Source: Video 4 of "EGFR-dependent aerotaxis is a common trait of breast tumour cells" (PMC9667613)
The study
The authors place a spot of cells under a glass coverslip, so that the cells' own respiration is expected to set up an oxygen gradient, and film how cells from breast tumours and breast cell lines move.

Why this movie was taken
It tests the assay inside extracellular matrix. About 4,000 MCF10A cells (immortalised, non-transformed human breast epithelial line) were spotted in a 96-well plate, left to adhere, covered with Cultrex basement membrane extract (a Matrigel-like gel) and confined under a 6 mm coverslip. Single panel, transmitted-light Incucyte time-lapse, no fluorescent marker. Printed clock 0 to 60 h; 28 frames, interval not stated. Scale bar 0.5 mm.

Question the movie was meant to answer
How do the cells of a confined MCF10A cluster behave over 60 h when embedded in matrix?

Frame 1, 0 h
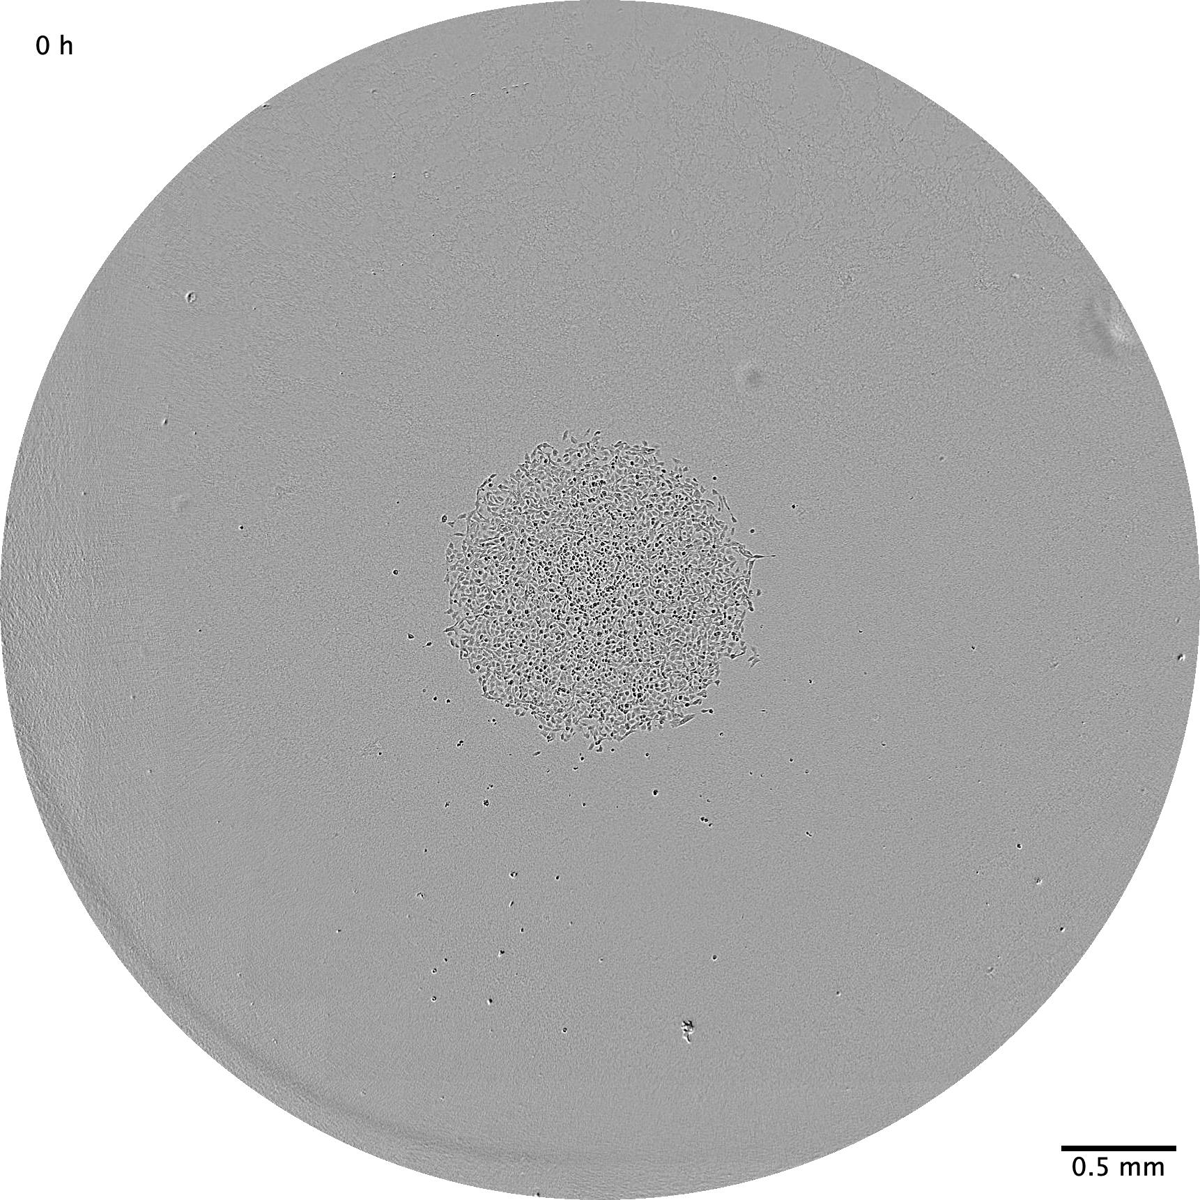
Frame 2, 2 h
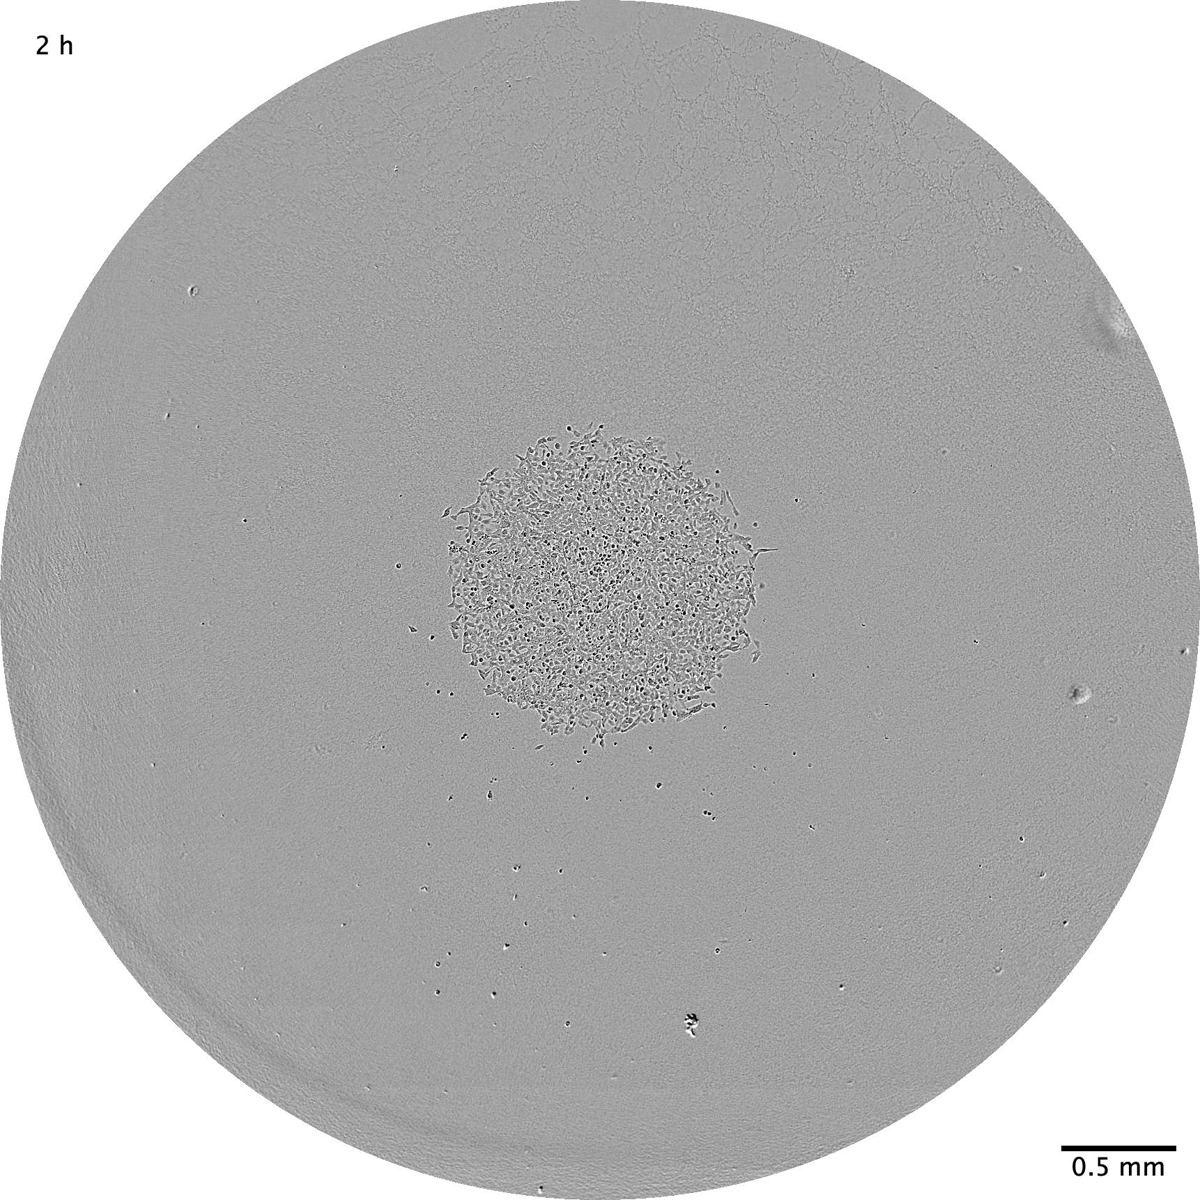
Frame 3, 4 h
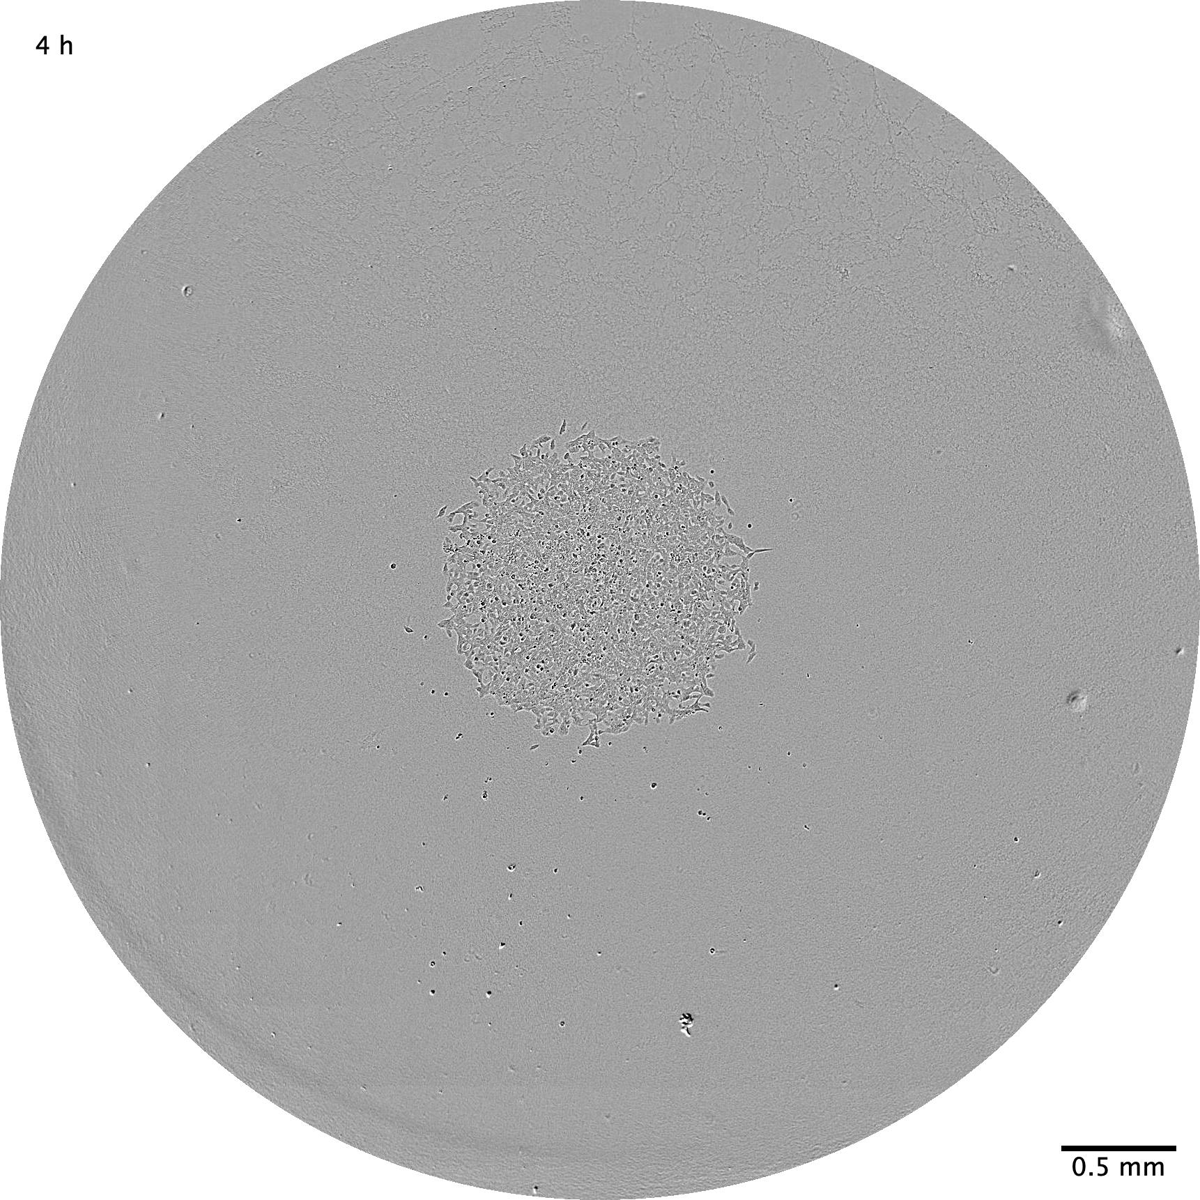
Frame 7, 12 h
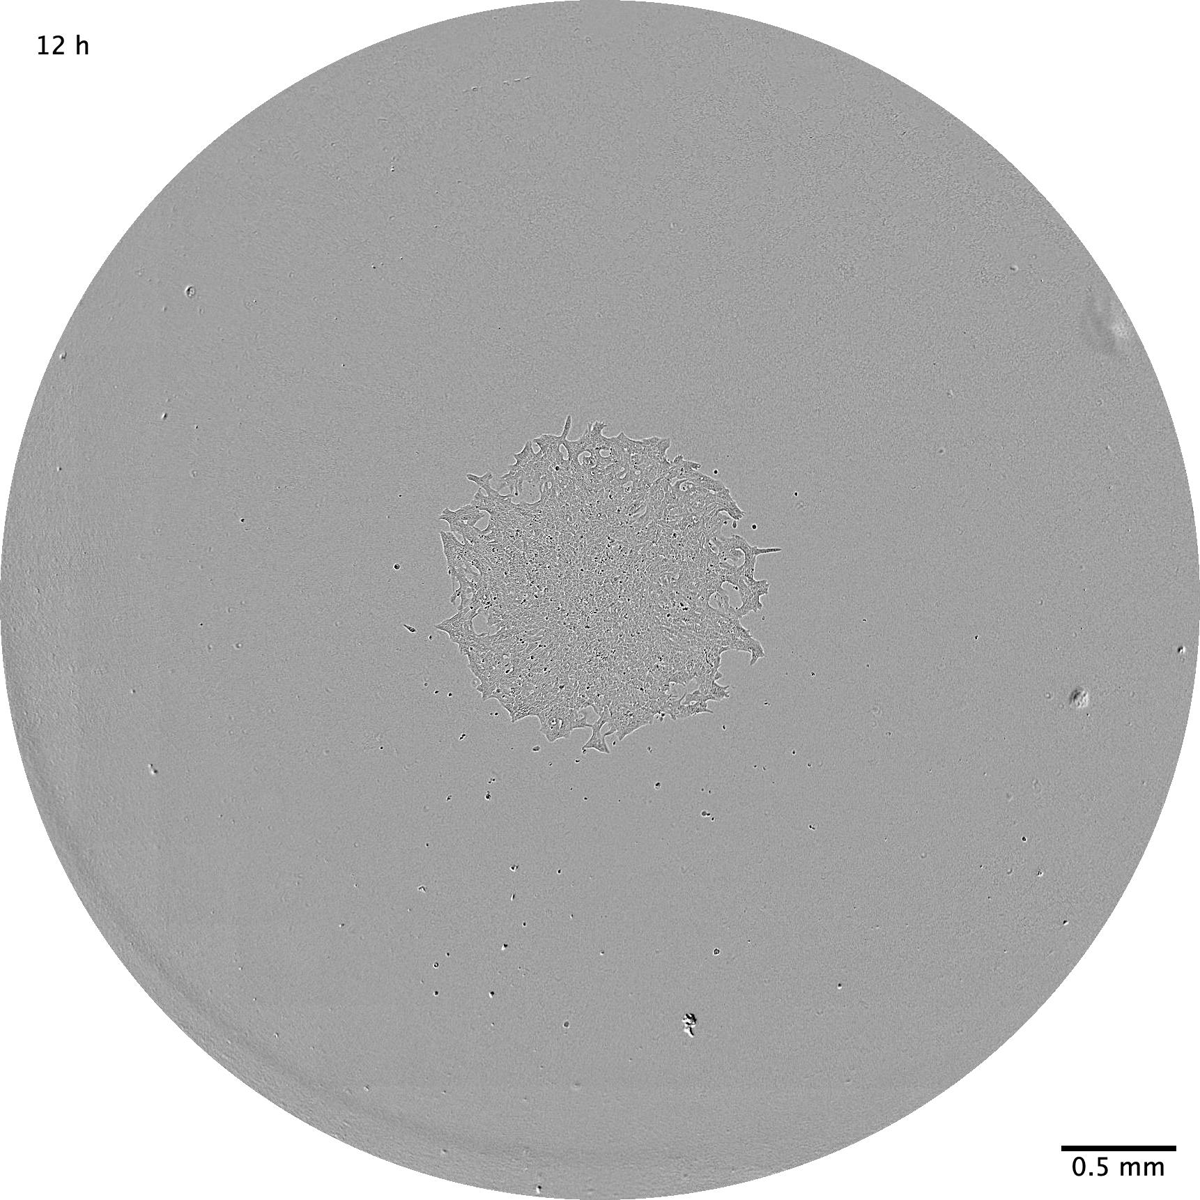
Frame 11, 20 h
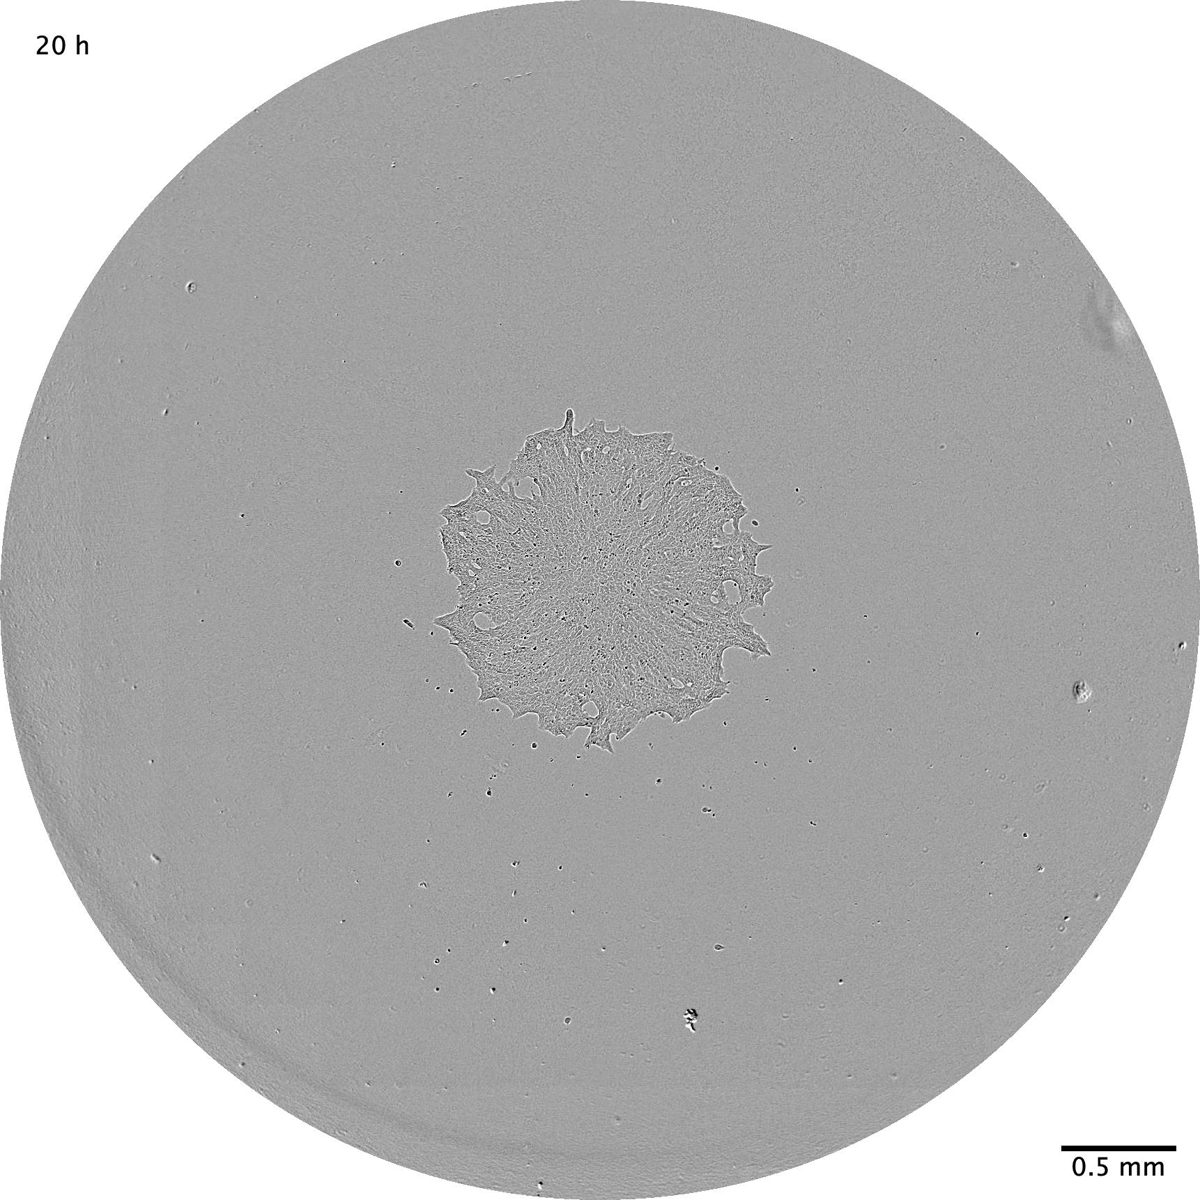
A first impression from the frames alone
Finger sites seem fixed in the first hours and remembered for 60 h. The right-hand finger at 60 h sits where one cluster already sent out a thin process at 0 h. The top finger sits where spindle cells lay just outside the rim at 0-4 h, and the longest finger sits where the left outlier was absorbed. The left, lowest and lower-right tips can be followed from about 6-12 h to the end. The right process shortens at about 12-14 h, yet a finger later forms at the same place. The notes linked fingers only to two captured cells; here at least three fingers trace to cells that were ahead of the rim early. Inference: the site carries a memory, through a persistent leader cell, a matrix track or lasting adhesions, rather than arising from a late instability of a smooth edge. Alternative: in a slow sheet any initial bump survives because the whole rim moves uniformly.

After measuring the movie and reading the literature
Early bumps on a slow colony edge persist
In one matrix-covered breast-cell colony, bumps on the rim in the first hours are still faintly visible 60 hours later but gain no extra ground, so they look like the fading leftover shape of a slow-moving edge; whether any cell or matrix memory helps to keep them was not tested.

The tests that would decide for site memory, ablating tip cells or placing labelled cells ahead of fresh colonies, cannot be run on this movie. Two tests of mine also failed. Gains in separate time windows are uncorrelated, but a planted 60 um bonus was detected in only 22% of runs, so that result says nothing. And my first sign that stray bodies ahead of the rim mark later bumps (three bodies, p = 0.006) did not survive other thresholds and frames: p from 0.02 to 0.64 over eight settings.

What is seen, in one colony: the rim advances about 110 um in 60 h. Its early outline correlates with the final one, r = 0.31 to 0.34 from 0-6 h, rising to 0.76 from 38 h, above every rotated control. But the early outline explains only about a tenth of the final variance, and only 7 of 13 final peaks match a 6 h peak within 4 degrees, against 4.2 by chance (p = 0.10).

Close-ups give a mixed picture. The right spike never vanishes: it falls from 116 to 25 um and recovers to about 75 um at the same place. A free cell joins at the top at about 10-12 h. The left outlier joins only at about 34-36 h, at a tip already present at 4-6 h. The second most prominent final finger, near 300 degrees, emerges after about 36 h.

The useful test is whether early bumps later gain more ground. They gain less: r = -0.23, with 64 um for the top tenth and 99 um for the bottom tenth. A planted bonus of only 10 um, on angle-scrambled gains, would have turned this positive. Net amplification is therefore excluded; a small bonus hidden under levelling of the edge is not. Four of six early tips move about as far as the rim. Strictly uniform advance fails too, since bumps shrink. Fading inheritance of the starting shape fits best; its cause is untested.

Both companion movies show fading outlines, and 0 of 16 comparisons show significant extra gain at early bumps. At similar distance, gel-free MCF10A keeps more of its outline (about 0.6) than this colony (0.31), so nothing points to the gel as a store of memory; these are single colonies.

Fig. 6A appears to show this very well, left finger included, without comment; the paper reports only failure to invade. Position-specific persistence of a front is known. A modest, largely ordinary result.

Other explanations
(a) Active site memory (leader cell, matrix track, adhesions) as the general cause: about 15%. For: right-spike recovery, 1 site. Against: no net extra advance. The deciding tests, tip ablation and labelled cells, cannot be run on this movie.
(b) Capture of stray cells seeds fingers. Seen directly at 2 sites (top, left). As a rule it is not supported. My first test (three bodies, p = 0.006) depended on the detection threshold. Over 8 settings the rotation p is 0.077, 0.118 (0 h), 0.533, 0.644 (2 h), 0.051, 0.07 (4 h), 0.023, 0.103 (6 h); at the looser 4 h setting 5 of 10 bodies end at above-median rim, and at 2 h 3 of 9. Live cells and debris are not separated reliably. About 35% that capture raises the odds.
(c) Late instability alone: rejected as the only source because profiles correlate from 0 h; possible for the 300 deg finger.
(d) Drift, stitching or segmentation artefact: under 5%; frames registered, correlation falls smoothly, main features visible by eye.
(e) Movie swap: effectively excluded for this movie. Fig. 6A MCF10A +ECM appears to show the same well, with the same left finger and debris pattern.

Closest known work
PMC8065107 (opened, keyword passages), nearest: Rat1 fibroblast fronts followed for 40 h, some cavities acting as local pinning sites and, with forskolin, initial protrusions that elongate into fingers between regions that barely move. Same: front shape persists at particular positions, and starting protrusions can become fingers. Differs: no gel, starting edge flat in controls, no angle-by-angle early-late correlation in the passages read. What is left as new is only the measured decay of the outline correlation in one gel-covered MCF10A colony.
PMC6110746 (opened, keyword passages): MDCK leader sites foreshadowed by traction and stress in follower cells. Same: sites set before they are visible. Differs: mechanical prepattern; no forces measured here.
PMC6304124 (abstract only): theory of fingering in an active droplet; no net amplification seen here.
PMC6208388 (opened, keywords found nothing on matrix or fingers): the group's earlier aerotaxis paper.

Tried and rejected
Window-to-window gain correlation: no signal, but the power test shows that it would miss large bonuses, so it is not used. Three-body capture test: not robust to threshold or frame. First segmentation of companion movies failed on some frames and was replaced. Peak matching is inconclusive before 22 h. Late T6 frames were left out of the gain tests because fingers curve and radius is multivalued. Leader-lifetime literature search returned nothing useful.

